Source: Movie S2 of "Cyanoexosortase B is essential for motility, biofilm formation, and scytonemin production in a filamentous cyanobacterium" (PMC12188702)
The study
The authors delete crtB, which encodes a putative exosortase (a membrane protein thought to process secreted PEP-CTERM proteins), in Nostoc punctiforme and examine the hormogonia, the specialized filaments that can glide. Gliding uses type IV pili and a secreted hormogonium polysaccharide (HPS).

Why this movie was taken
It is a medium-swap test. Filaments of one strain were induced to form hormogonia for 24 h in cell-free culture supernatant from another strain or their own, then spotted on 0.5% noble agar under a cover slip and imaged through a dissecting microscope. No fluorescent marker; filaments appear dark on a light background. Six panels. Top row, hpsE-G deletion (HPS-deficient) filaments with supernatant from, left to right, wild type, hpsE-G and crtB. Bottom row, crtB deletion filaments with the same three supernatants in the same order. One frame every 15 s, clock 00:00 to 09:30 (m:s). Scale bar 250 µm.

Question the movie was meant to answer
Do filaments of each mutant move, and does this depend on which strain the supernatant came from?

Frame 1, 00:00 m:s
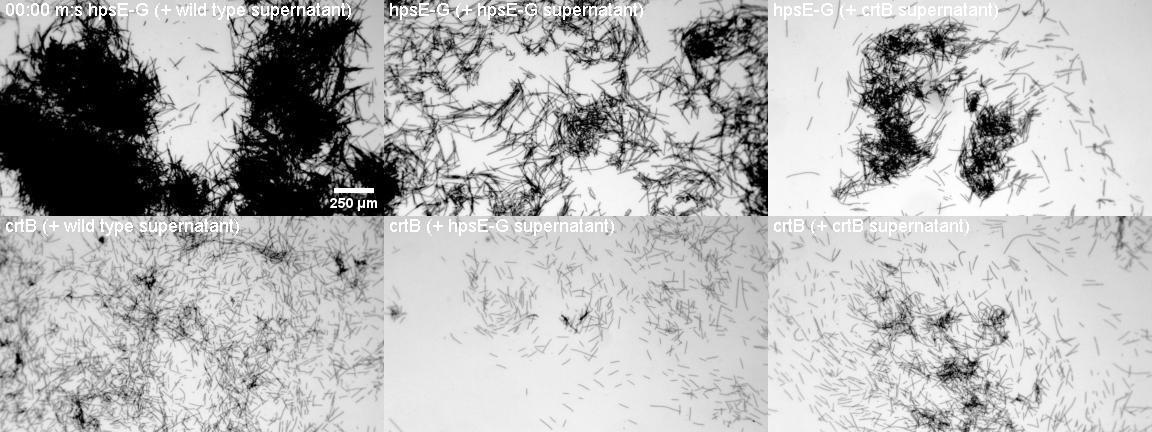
Each short dark rod is a hormogonium, a chain of small cells that a *Nostoc* filament forms for dispersal. In earlier work on this species, type IV pili arrayed near the cell junctions extend, grip the surface and retract, and the combined pull of many cells slides the whole chain along its long axis. Secreted HPS is also required, probably by helping pili engage the surface, and because it is released, medium containing it can restore gliding to filaments that make none.

The swap uses that shareability. If crtB supernatant mobilizes hpsE-G filaments, the crtB mutant must still release usable HPS; if wild-type supernatant fails to mobilize crtB filaments, their defect probably lies in the cell or its envelope rather than in a missing shared product.

At the start, both mutants are present as short filaments, so neither deletion prevents fragmentation into hormogonium-like chains. The hpsE-G filaments sit largely in tangles, densest and fringed with pointed bundles in wild-type supernatant, with more single filaments around the clumps in crtB supernatant. The crtB filaments lie mostly singly, with small clusters. Uneven loading could explain some of this, and a single frame cannot yet show which filaments glide.

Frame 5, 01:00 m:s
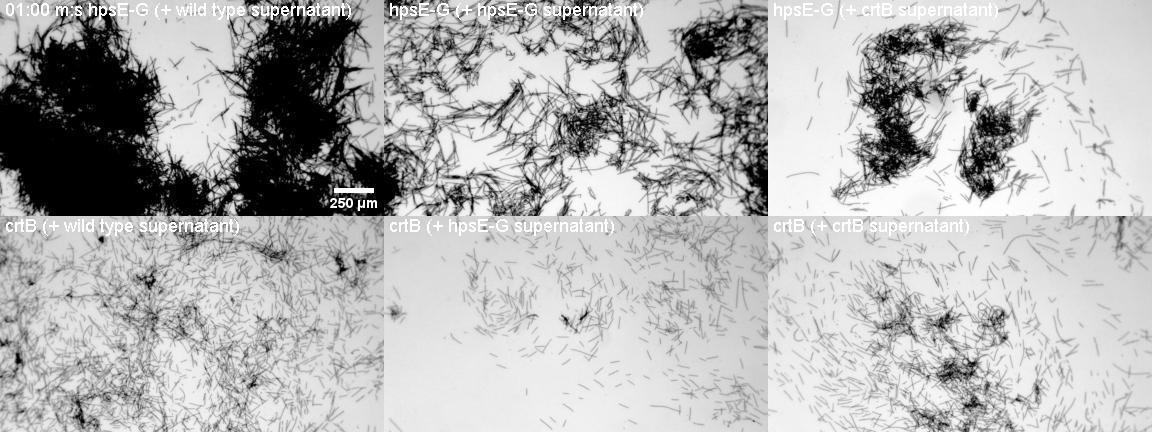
The hpsE-G hormogonia given wild-type supernatant are gliding. In the gap between the clumps, several loose filaments slide along their own long axes, each in its own direction: one about 150 µm long moves roughly 35 µm out from the clump margin in this minute, near 0.6 µm/s, and others slip a smaller part of their length. Neighbouring filaments, including a V-shaped pair and a crossed bundle, hold still, and so do the clumps, so flow is not carrying them. This fits type IV pili that were ready to pull and lacked only HPS to grip, now supplied by the medium.

The speed is in the range of wild-type gliding: in the companion movie of this study, most wild-type filaments cover about 0.1 to 0.4 µm/s. The hpsE-G filaments in their own or crtB supernatant stay where they are, although many have free ends. The crtB filaments keep their spacing and angles in all three media. Those in wild-type and crtB supernatant shift together by a few micrometres, which is passive settling rather than gliding, so supplied HPS has not mobilized crtB.

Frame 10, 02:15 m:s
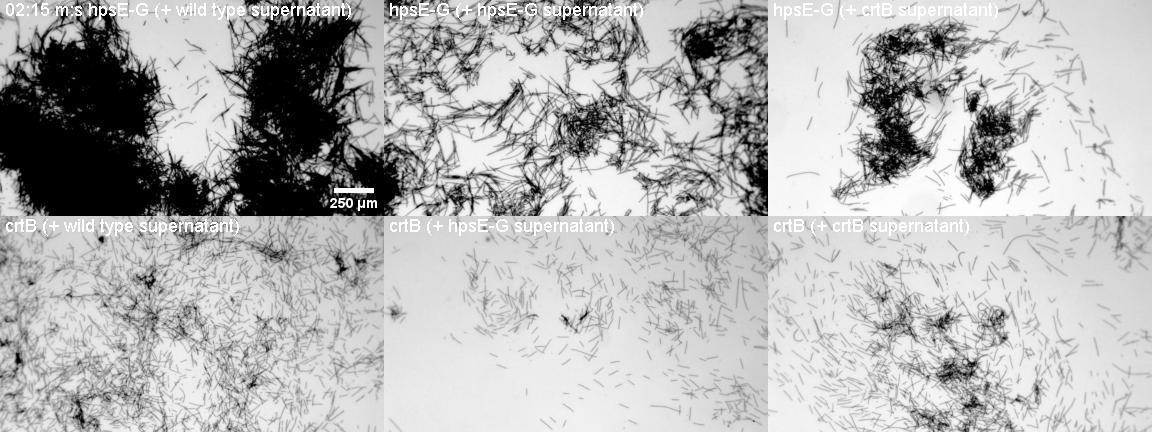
The hpsE-G hormogonia given wild-type supernatant keep gliding, while crtB filaments stay put. Two loose filaments in the gap slide into line and overlap as a thicker bundle that advances along its axis at about 0.6 µm/s, while a pair nearer the open agar slides the other way and begins to splay apart. One filament is working free of the lower clump margin, tip first. Filaments beside them stay in place and the moving ones head in different directions, which argues against the liquid carrying them.

This is what pili gaining traction from supplied HPS would produce. The response is patchy: roughly half the loose filaments move, and the clumps as wholes do not, probably because cohesion within the mass resists the pull of individual chains.

The hpsE-G filaments in their own and in crtB supernatant show no travel, so crtB medium is not substituting for wild-type medium. The crtB filaments hold their pattern in all three media apart from a slow shared drift. Even wild-type supernatant has not mobilized them, strengthening the case for a defect that shared products cannot bypass.

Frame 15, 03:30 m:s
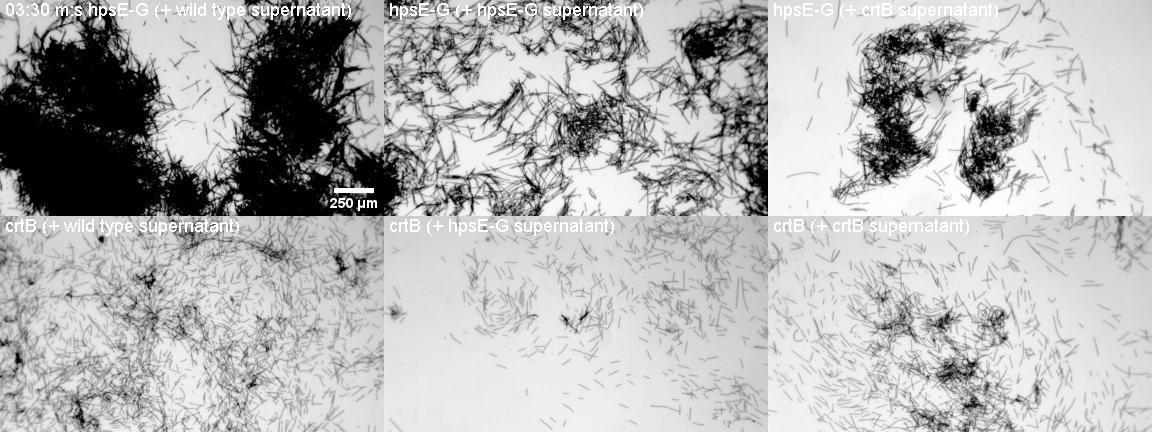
Gliding continues in the hpsE-G culture given wild-type supernatant and nowhere else. The thick two-filament bundle advances tens of micrometres along its axis toward the neighbouring clump. The pair nearer the open agar has separated, its members now sliding on different headings, and the filament leaving the lower margin lies free in the gap with a second one drawn out beside it. The clump fringe therefore does shed filaments, one at a time rather than as a stream. The V-shaped pair and the crossed bundle remain still, so traction differs between filaments lying side by side, perhaps because some are pinned to the agar or to each other.

The hpsE-G networks in their own and crtB supernatants hold their arrangement. Wild-type medium thus supplies something that hpsE-G lacks and that crtB medium does not visibly provide, most simply usable HPS. The same wild-type medium leaves crtB filaments without independent movement. With hpsE-G as a working positive control on the same kind of agar, this points to a further fault carried by the crtB cells themselves.

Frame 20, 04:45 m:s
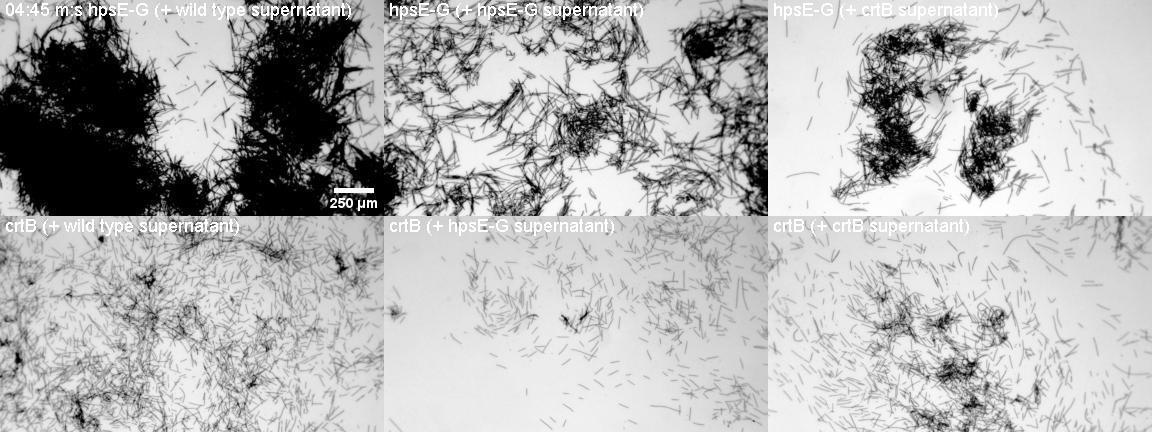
The rescued hpsE-G hormogonia sustain their gliding. Over these 75 s several loose filaments in wild-type supernatant each cover about 30 to 50 µm along their own axes, at roughly 0.4 to 0.7 µm/s and on diverging headings: the thick bundle toward one clump, a thin filament toward the opposite one, others away into open agar. The two filaments that left the lower margin keep moving outward. Such steady axial travel fits coordinated pilus retraction along the chain, with the cells pulling the same way, and not random jostling. The crossed bundle and the V-shaped pair still hold, so movement remains a property of individual filaments.

Loose hpsE-G filaments in crtB supernatant have free ends and open agar too, yet stay put, so entanglement does not explain their immobility. More likely their pili find too little HPS to grip. The many single crtB filaments in wild-type supernatant also have room to move but do not, which suggests that their block lies elsewhere, in pilus activity or the cell surface.

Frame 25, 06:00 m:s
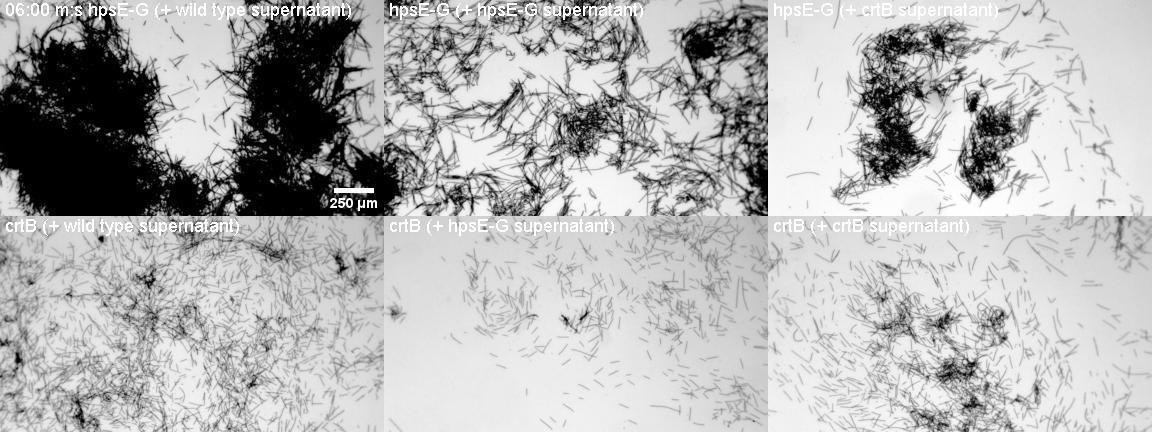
The hpsE-G hormogonia in wild-type supernatant now glide into contact with others. The thick bundle reaches the fringe of the neighbouring clump, a thin filament closes on the opposite clump at about 0.6 µm/s, and another slides up to the V-shaped pair. A long straight filament is beginning to emerge from a clump margin. Filaments thus join and leave the groups by sliding, as motile hormogonia do when they gather; the crossed bundle alone keeps its place and angle.

No reversal is evident among the filaments followed so far, which keep their headings for minutes, so the pulling along each chain stays polarized.

The hpsE-G filaments in their own and crtB supernatants, and the crtB filaments in all three, show no such exchange. A slow response is an unlikely explanation, since all had spent 24 h in the medium before imaging. The crtB filaments in wild-type and crtB supernatant do share a common drift of a few micrometres that is dying away, but neighbours move together, unlike gliding. The crtB immobility therefore does not depend on the medium's source, whereas hpsE-G movement does.

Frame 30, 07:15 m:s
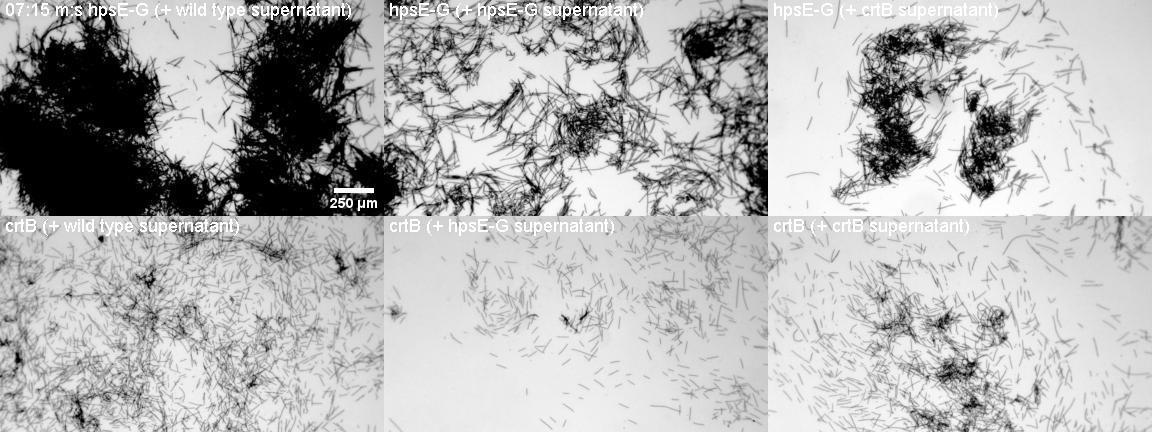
The hpsE-G hormogonia in wild-type supernatant go on gliding, and the crossed bundle that had stayed fixed now rearranges, its arms swinging together into a bent strand. The long straight filament draws further out of its clump, a short one leaves the fringe and heads across the gap, and the filament that reached the V-shaped pair slides along it. The two filaments from the lower margin keep advancing at about 0.4 to 0.5 µm/s. Contact does not stop the chains, so their pili probably grip neighbouring filaments, or the HPS around them, as well as the agar.

The remaining cultures hold their arrangement. This makes the comparison informative about secretion by crtB: medium from wild-type cells mobilizes hpsE-G, medium from crtB cells does not, so the crtB mutant probably releases too little usable HPS. The same wild-type medium fails to mobilize crtB, so missing HPS cannot be its only problem. Whether its pili are absent, inactive or unable to engage HPS cannot be seen here.

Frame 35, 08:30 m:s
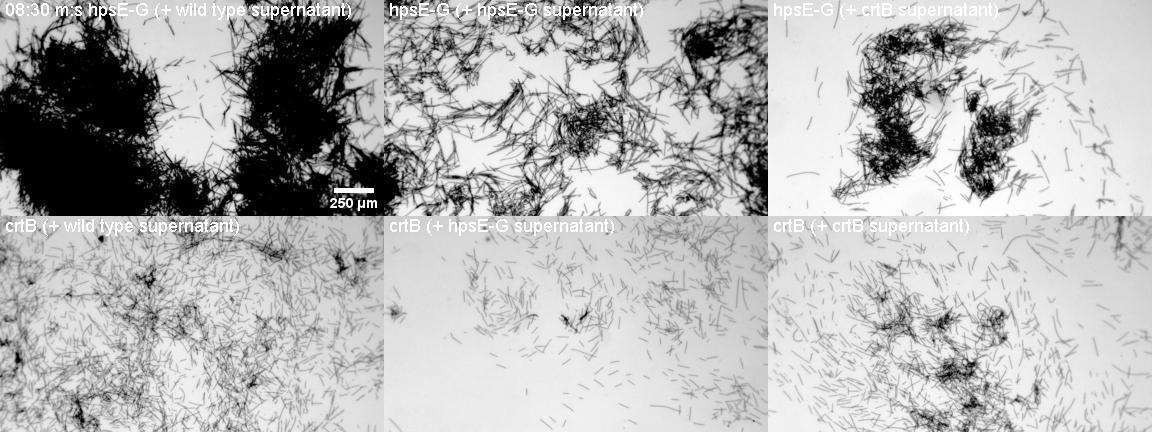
The rescued hpsE-G filaments keep exchanging places between groups. In wild-type supernatant the short filament that left one clump crosses the gap at nearly 0.6 µm/s toward the V-shaped pair, which has become a staggered row as its newest member slides along it. The long straight filament moves further clear of its clump, the former crossed bundle keeps bending, and the filaments from the lower margin close on a curved one in mid-gap. In other filamentous cyanobacteria, gliding and collision build such groups into networks [PMC12288463]; here the dense cores do not move, so only loose and fringe filaments take part.

The clumps in the other hpsE-G cultures neither shed nor recruit filaments, and crtB filaments in contact do not slide past one another in any medium. For hpsE-G this fits pili without enough HPS to grip; for crtB, whose wild-type medium is the one that mobilizes hpsE-G, it fits pili that give no net traction. The steps behind that failure cannot be seen at this magnification.

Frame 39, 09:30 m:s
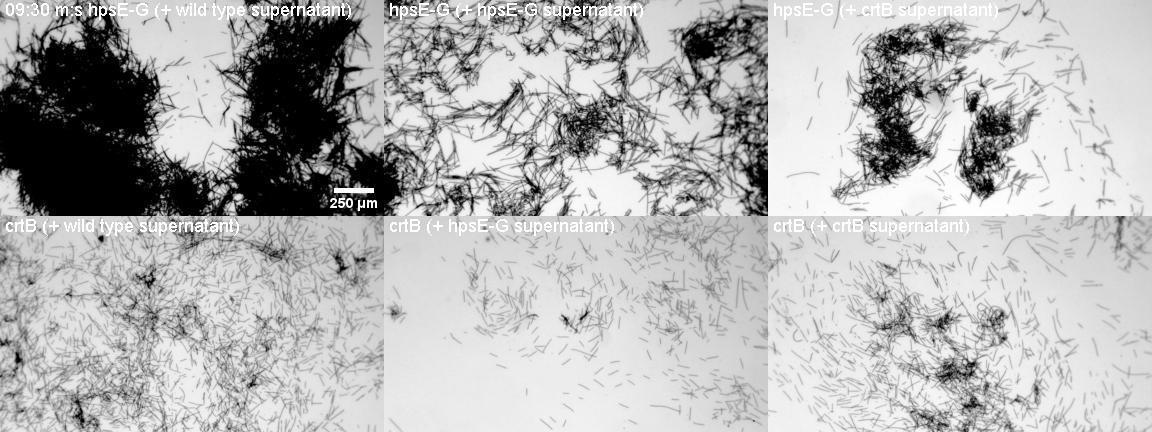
The hpsE-G hormogonia in wild-type supernatant are still gliding when the recording ends. In the last minute the short filament joins the staggered row, a filament from the lower margin meets the tip of the curved one, and the long straight filament lies largely clear of the clump it came from. Followed filaments have covered up to about 170 µm, more than a body length, at 0.4 to 0.7 µm/s. In the companion movie most wild-type filaments glide no faster, so supplied medium restores speed to the filaments that move, though many stay still and the clumps do not disperse.

The hpsE-G filaments in their own and crtB supernatants end where they began. The crtB filaments do too in all three media, apart from a shared drift of up to about 15 µm and a few edge filaments in wild-type supernatant that swung sideways rather than sliding lengthwise. So hpsE-G movement depends on the medium's source and crtB immobility does not. The simplest reading is that crtB cells release too little usable HPS and also have a fault in the cell or envelope, such as an unprocessed PEP-CTERM protein needed for pilus function, but that link is a guess.

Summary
Hormogonia glide when type IV pili along the filament extend, grip and retract. Released HPS is also required, probably as the surface the pili grip, so medium can carry it between strains. Over 9.5 minutes only one of the six cultures glides: hpsE-G in wild-type supernatant. From the first minute to the last, roughly half of its loose filaments slide along their own long axes at about 0.4 to 0.7 µm/s, in different directions. Some travel 140 to 170 µm, leave the clump fringes and join other groups, while the dense clumps stay. A crossed bundle holds until about 06:00, then rearranges. The hpsE-G filaments in their own and crtB supernatants keep their places throughout. The crtB filaments make no independent lengthwise movement in any medium; those in wild-type and crtB supernatant only drift together, by up to about 15 µm and ever more slowly.

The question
The movie answers it. hpsE-G filaments move in wild-type supernatant but not in their own or crtB supernatant, so their movement depends on the source. crtB filaments do not glide in any supernatant, including the one that mobilizes hpsE-G. In earlier work conditioned medium likewise restored movement to HPS-deficient filaments [PMC12288463]. This suggests that crtB cells release too little usable HPS and also have a cell-bound defect that supplied HPS cannot bypass, perhaps in their pili. I am confident about which culture moves, because filaments can be followed frame by frame beside stationary neighbours, and less so about the cause: HPS and pili are not shown, density differs between cultures, and there is one field for each. This movie has no wild-type filaments, but in the companion movie most glide at about 0.1 to 0.4 µm/s while crtB filaments stay still.

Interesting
1. hpsE-G filaments form the densest, bundle-fringed masses in the one medium that restores gliding. Movement during induction may have gathered them, since filaments still join groups by sliding here. Low confidence, because loading could differ. Test: equalize density, film the 24 h induction, and stain HPS with a lectin.

2. crtB filaments lie mostly singly, whereas hpsE-G filaments tangle even in their own supernatant. Loss of crtB may reduce adhesion between filaments, through fewer pili or an altered surface, but the hpsE-G cultures also look more heavily loaded. Test: matched-density aggregation assays, with surface PilA labelling in both mutants.

3. A few crtB filaments at the population edge in wild-type supernatant swing sideways, as if held at one end, against the shared drift of their neighbours. Flow is the likelier cause, but weak, uncoordinated pulling by residual pili is possible. Low confidence. Test: track them at higher magnification alongside beads and a pilus-deficient strain.

